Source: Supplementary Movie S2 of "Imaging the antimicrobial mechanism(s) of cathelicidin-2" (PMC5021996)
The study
The authors use live confocal imaging, electron microscopy and binding assays to investigate how the chicken host defence peptide cathelicidin-2 (CATH-2) acts on the bacterium Escherichia coli.

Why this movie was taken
It shows a field of several cells, to complement a companion movie of one representative cell. Live mid-logarithmic E. coli, apparently strain 506 (smooth LPS), are held in low-melting agarose under Hepes buffer. Green is FITC-labelled CATH-2 (0.9 µM final). Red is propidium iodide (PI, 5.1 µM), the marker for permeability of the cytosolic membrane, put in the buffer before filming. The peptide was added after the movie was started; the exact frame of addition is not stated. It is a single merged panel; the grey background image is probably DIC, as in the companion movie. Overlap of green and red looks yellow to orange. The printed clock runs from 0.0 to 7.0 min over 105 frames, so about 4 s per frame. Scale bar 2 µm.

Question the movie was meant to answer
Where and when do the peptide and PI signals appear in each bacterium, and how similar are the cells to one another?

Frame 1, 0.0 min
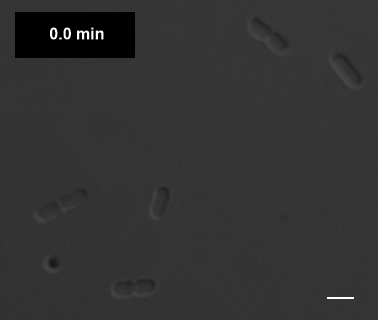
These E. coli are intact and, by the PI criterion, still hold their cytosolic membranes closed. PI already bathes them, yet no cell shows PI signal. PI fluoresces strongly only when it binds nucleic acid, so the dye is being kept away from the chromosome and RNA. No FITC-CATH-2 is visible on any cell either, which fits the peptide not yet having been added or not yet having arrived through the agarose.

Each bacterium is wrapped in an LPS-covered outer membrane, a thin peptidoglycan wall in the periplasm, and a cytosolic membrane that holds the ion gradients powering the cell. CATH-2 is cationic, and in other work such peptides are drawn to anionic LPS and then to the anionic lipids beneath. The experiment asks whether the peptide gathers at the envelope, poles or septum before PI enters, or whether the two arrive together.

The population looks like a growing one: three of the five rods are constricted or partitioned at mid-cell, so they are dividing, while two show no visible septum. These stages matter because division sites and poles differ from the side wall in curvature and, in other studies, in lipid content. The small round body is probably a bacterium seen end-on.

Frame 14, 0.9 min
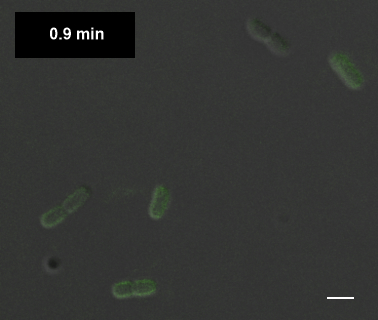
CATH-2 has reached the bacteria and coated their envelopes, while their cytosolic membranes still exclude PI. FITC-CATH-2 appears on all five rods between 0.3 and 0.4 min, rises fastest over the first 10 to 15 s, and then keeps building more slowly on four of them; the far dividing cell stays faint and flat. Such fast binding fits capture by LPS. In other work CATH-2 binds smooth LPS but not rough LPS, perhaps first through the O-antigen (PMC6423055), so charge need not be the only attraction. Light microscopy cannot separate the outer from the cytosolic membrane. A scan disturbance at 0.3 min probably marks the peptide's addition.

The peptide outlines all five rods, leaving paler interiors, with no clear preference for septa or poles. The outline is sharpest on the lower dividing cell and least sharp on the far undivided rod, perhaps because the optical section cuts the cells at different heights. Faint wavy peptide-labelled threads beside cells could be flagella or shed envelope material.

The round body stays unlabelled, weakening my earlier guess that it is a bacterium end-on, unless it lies out of focus. Peptide binding therefore precedes detectable PI entry, and surface coating alone has not yet opened these cells to PI.

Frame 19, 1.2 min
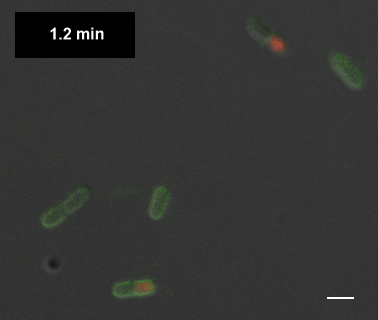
CATH-2 has now breached the cytosolic membrane in two dividing bacteria, but in only one daughter compartment of each. PI appears almost simultaneously in both at about 1.2 min, roughly 0.8 min after the peptide bound, and brightens within one frame (about 4 s). This abrupt onset suggests a sudden local failure of the membrane rather than slow seepage. PI sits inside the peptide-labelled rim, as expected if it is binding DNA and RNA.

PI stops at mid-cell, so the sister cytoplasms are probably already sealed apart by septal membrane, and each daughter fails independently. The third dividing cell and both undivided rods still exclude PI despite their coating, so septation alone does not dictate timing.

On the far dividing cell, a little CATH-2 gathers at the constriction just before PI enters, which qualifies my earlier remark about no septal preference. The breach may start there, though one cell cannot establish it.

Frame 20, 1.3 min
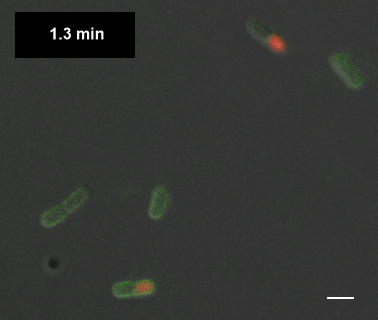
The two breached daughter compartments stay open to PI, while their sister compartments still exclude it. PI brightens by roughly 40% in both within this one frame interval (about 4 s), so dye is still reaching DNA and RNA quickly and neither compartment is near the end of its filling. FITC-CATH-2 signal inside the same two cytoplasms is also beginning to climb, more slowly than PI. The peptide is cationic and could bind these anionic polymers once the membrane fails, although some of this signal may come from envelope above and below the optical section.

The sharp stop at mid-cell persists in both cells, which strengthens the case that their daughter cytoplasms are already sealed apart. The remaining dividing cell and both undivided rods keep their peptide coating without PI, so their cytosolic membranes still hold at this dye's detection limit. No new compartment fails in this interval.

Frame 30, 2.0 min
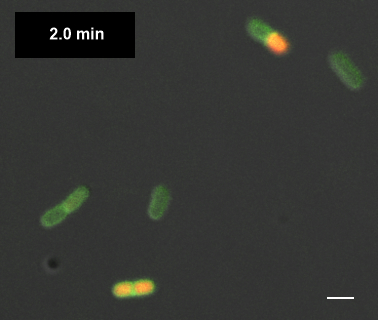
CATH-2 has now opened the second daughter of the lower dividing cell, and peptide is accumulating inside the breached compartments. PI appears in this sister at about 1.5 min, some 0.3 min after the first, and then rises almost as fast as it did there, reaching half its final displayed level within about 20 s. Failure is therefore separate in each daughter but similarly abrupt. FITC-CATH-2 joins PI in both interiors, probably because peptide enters and binds anionic DNA, RNA or ribosomes, as proposed for LL-37 (PMC6338858). The peptide becomes strongest at the septum between them.

In the far dividing cell, the breached half gains peptide too, most clearly on its septal side. Its sister takes on peptide steadily but still excludes PI.

The third dividing cell is starting to fail. At about 1.8 min peptide signal inside one daughter jumps within a single frame (about 4 s), and a weak PI signal follows within seconds and grows slowly to 2.0 min. This points to a sudden breach that passes PI only slowly, perhaps because it is small. Its sister and both undivided rods stay PI-negative.

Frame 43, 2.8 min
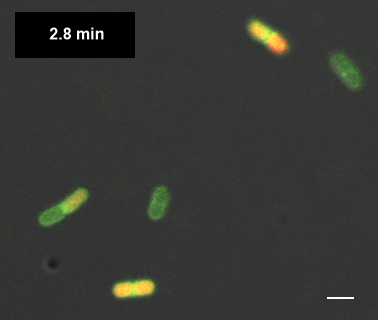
CATH-2 has now opened the second daughter of the far dividing cell, and the slow failure in the third dividing cell continues. In the far cell's sister, peptide signal had been climbing well before any PI; it surges at about 2.1 to 2.2 min, and PI appears at 2.2 min, passes half its final displayed level by about 2.5 min and keeps rising. In its partner PI was abrupt and peptide lagged, so the balance of the two signals differs even between sisters. Perhaps peptide can load the envelope or cytoplasm before the larger breach that admits PI, though signal spreading from the bright partner may add to the early peptide rise.

In the third cell, one daughter gains PI gradually over the whole interval, which suggests a smaller or slower-growing leak, while its sister still excludes the dye. Both compartments of the lower cell gain a little more peptide.

The undivided rods remain PI-negative, but the far one acquires a persistent peptide focus near mid-cell from about 2.2 min, and by 2.8 min a faint peptide line runs from it across the cell. This fits a nascent division site better than a random cluster, without proving it. By 2.8 min interior peptide signal has begun to climb in both rods, with no detectable PI.

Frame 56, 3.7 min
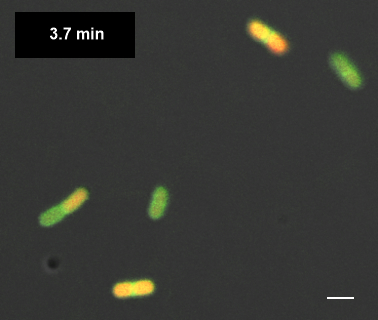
CATH-2 is now slowly breaching the last holdouts: both undivided rods and the remaining daughter of the third dividing cell. Interior peptide signal in the two rods rises from about 2.8 to 2.9 min, quite steeply in the far one. PI follows weakly from about 3.1 to 3.2 min in the nearer rod, 3.2 to 3.5 min in the far rod and 3.3 to 3.5 min in the third cell's late daughter, so these three fail almost together. In all three, peptide signal leads PI by roughly 20 s or more. This could mean small defects that pass peptide before much PI.

PI appears at both ends of the nearer rod at once, slightly weaker in between, as expected for two nucleoids in one shared cytoplasm. Every dividing cell lost one daughter before either undivided rod leaked. In other work LL-37 also permeabilizes the outer membrane of septating E. coli earlier (PMC5509375), but one late daughter failed no sooner than the rods, and five cells make this only a tendency.

The far rod's mid-cell focus persists as the interior fills around it. The third cell's earlier-breached daughter keeps gaining PI. The lower and far dividing cells have reached the top of the displayed PI range, so further PI uptake there cannot be read.

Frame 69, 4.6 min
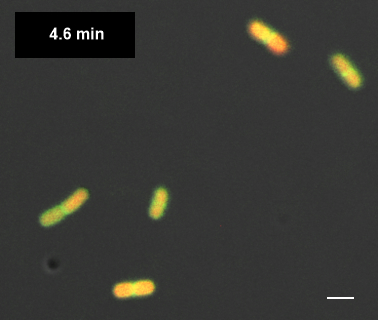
CATH-2 has now made every cytoplasm in the field permeable to PI, and the late cells keep filling slowly. PI rises strongly in both undivided rods, passing about half its final displayed level at 4.3 to 4.5 min, and in the third cell's last daughter, which reaches half at about 4.6 min. Most of the rise takes more than 1.5 min in these cells, against roughly 15 to 40 s in the first two daughters to fail, so their membranes probably carry smaller or fewer defects. The third cell's first daughter is the slowest of all, although it leaked before them, so early failure and fast failure are not the same thing.

In the far rod, PI rises in both halves with a lag of only about 10 s, on either side of the persistent mid-cell peptide focus. That pattern suggests two segregated nucleoids in a cytoplasm that is still mostly shared, with the focus at a future division site. "Undivided" may therefore hide an early division stage, which weakens the contrast I drew with dividing cells.

In the earliest-breached cells the balance shifts slightly toward PI because peptide signal is declining, probably from FITC fading. All cells keep their rod shape, so permeabilization has not visibly caused lysis.

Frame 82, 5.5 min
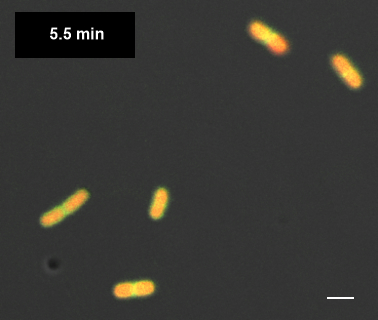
The late-breached cytoplasms are catching up, and the population is converging on one appearance: PI inside, CATH-2 both inside and on the envelope. The third dividing cell's last daughter gains PI steadily and nearly matches its sister by about 5.3 to 5.5 min, some two minutes after its PI first became detectable. Both undivided rods rise to the top of the displayed PI range, where the lower and far dividing cells already are. Cells therefore differ mainly in when and how fast they leak. Their similar endpoint may reflect PI approaching equilibrium with nucleic acid sites, but the display limit would hide real differences in final amount. Only the third cell's two daughters are still mostly below that limit, and both are still rising.

The far rod's mid-cell peptide focus remains faintly visible. CATH-2 still marks the rims and the third cell's septum around the PI-filled interiors, so peptide entry has not emptied the envelope. The far dividing cell's first-breached daughter stays relatively PI-rich and peptide-poor toward its outer pole, while its sister holds more peptide signal, perhaps from different peptide uptake or depth in the optical section. No cell visibly lyses.

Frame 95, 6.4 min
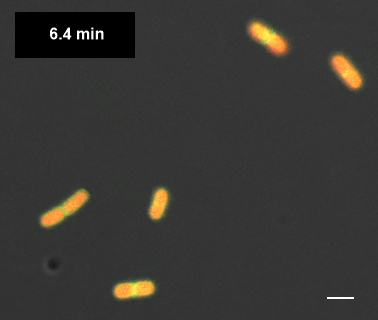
The permeabilized population is now close to a steady state in what the display can show. The third dividing cell is the exception: PI still rises slightly in both daughters, which now match although one began leaking about 1.5 min after the other. The delay leaves little trace in their PI signal, as expected if the dye is filling a similar set of DNA and RNA sites in each.

The far rod looks more PI-dominated than before, but its PI signal is already near the display limit while its peptide signal has fallen, so this shift is mostly loss of FITC signal rather than more dye. The same slow peptide decline runs through most of the field, early- and late-breached cells alike, which fits photobleaching better than release of peptide from particular cells.

CATH-2 still marks the rims and septa, and stays relatively stronger at the far rod's mid-cell, where there is membrane but probably less nucleic acid. The far dividing cell's first-breached daughter remains PI-rich and peptide-poor toward its outer pole, with the strongest peptide near the septum. All five cells keep their rod shape: their membranes are open to PI, but the wall still appears to hold.

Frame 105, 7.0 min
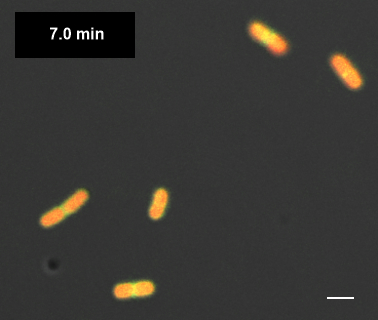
The permeabilized population has reached a near-steady state: no cell visibly changes its PI or CATH-2 pattern, apart from a slight further PI rise in the third dividing cell. PI stays in all eight cytoplasms, as expected if it is bound to DNA and RNA, so retention alone cannot show whether the membranes remain open. CATH-2 still marks rims and septa, and the far dividing cell's first-breached daughter remains PI-rich toward its outer pole.

Over the whole movie, peptide coated all five bacteria almost together, but PI became detectable between about 1.2 and 3.5 min. Binding was therefore synchronous and breaching was not, so something beyond arrival of the peptide sets the delay, perhaps local membrane state or division stage. The two cells that failed first had the strongest and the weakest visible coats, so coat brightness in this section did not predict failure.

All cells keep their rod shape without visible lysis; viability was not measured here. The two earliest-breached cells probably shortened by about 0.1 to 0.2 µm. With LL-37, cytosolic membrane failure also shortens E. coli, presumably through osmolyte loss (PMC5509375). The round body never took up either label, so it is probably not a bacterium, unless it lies out of focus.

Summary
CATH-2, a cationic peptide, coats the E. coli envelope and then opens the cytosolic membrane, letting PI reach DNA and RNA. PI-negative bacteria at 0.0 min acquired peptide on all five rods at 0.3 to 0.4 min, but their eight cytoplasms failed separately. One daughter in each of two dividing cells admitted PI abruptly at about 1.2 min. The lower cell's second daughter followed at 1.5 min, the third cell's first daughter at about 1.8 min (slowly) and the far cell's second at 2.2 min. Both undivided rods and the third cell's last daughter began to leak PI almost together, between about 3.1 and 3.5 min, and took more than 1.5 min to fill. Peptide also accumulated inside, probably on nucleic acids or ribosomes. By 7.0 min all cytoplasms looked similar, without visible lysis, though the two earliest-breached cells had probably shortened by 0.1 to 0.2 µm.

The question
The movie answers this partly. Timing is clear: peptide coats every bacterium before PI appears, binding is nearly synchronous, and PI onset spans about 2.3 min (1.2 to 3.5 min). Location is clear by compartment: peptide first outlines the envelope, with later enrichment at septa, while PI fills one cytoplasm at a time and stops at mid-cell (1.3 and 2.8 min). The cells differ in onset and in rate, from about 15 s to more than 3 min for most of the rise, but look alike at the end (7.0 min). That likeness is partly a display limit: PI is at the top of its range in most compartments, so final amounts cannot be compared, and the late shift toward PI is mostly declining FITC signal. The companion movie's single cell appears to be this movie's lower dividing cell; its separate channels confirm the order of events there, but it is not an independent cell. The movie cannot separate outer from cytosolic membrane binding or show where a breach starts, and five cells cannot establish frequencies.

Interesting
First, sister compartments fail independently, 0.3 min to about 1.5 min apart. Their cytoplasms were probably already sealed by septal membrane; I am fairly sure of this. Photobleaching cytoplasmic GFP in one daughter before adding peptide would test it.

Second, the first daughters to fail fill with PI faster than with peptide, whereas the later ones, including the far cell's abruptly failing second daughter, show interior peptide signal before PI. In the third cell's first daughter, peptide jumps within one frame and PI then creeps in for minutes. This could reflect different defects or peptide translocation, but peptide on the upper and lower cell surfaces or PI's detection threshold could mimic it. My confidence is low to moderate. Separate channels for all cells, z-stacks and a membrane-potential dye would help, with unlabelled peptide as a control for FITC effects on the breach.

Third, the far undivided rod forms a persistent mid-cell peptide focus from about 2.2 min, about a minute before detectable PI, and a faint peptide line crosses the cell there by 2.8 min. PI later rises on both sides within about 10 s of each other. It may mark a nascent division site in a mostly shared cytoplasm; a chance peptide cluster is less likely but possible. In Staphylococcus aureus, CATH-2 binds preferentially at the septum (PMC5663982), whereas here the septa stood out only around or after the breach. My confidence is low to moderate. Tagged FtsZ, a cardiolipin-deficient strain and many more cells would test this.

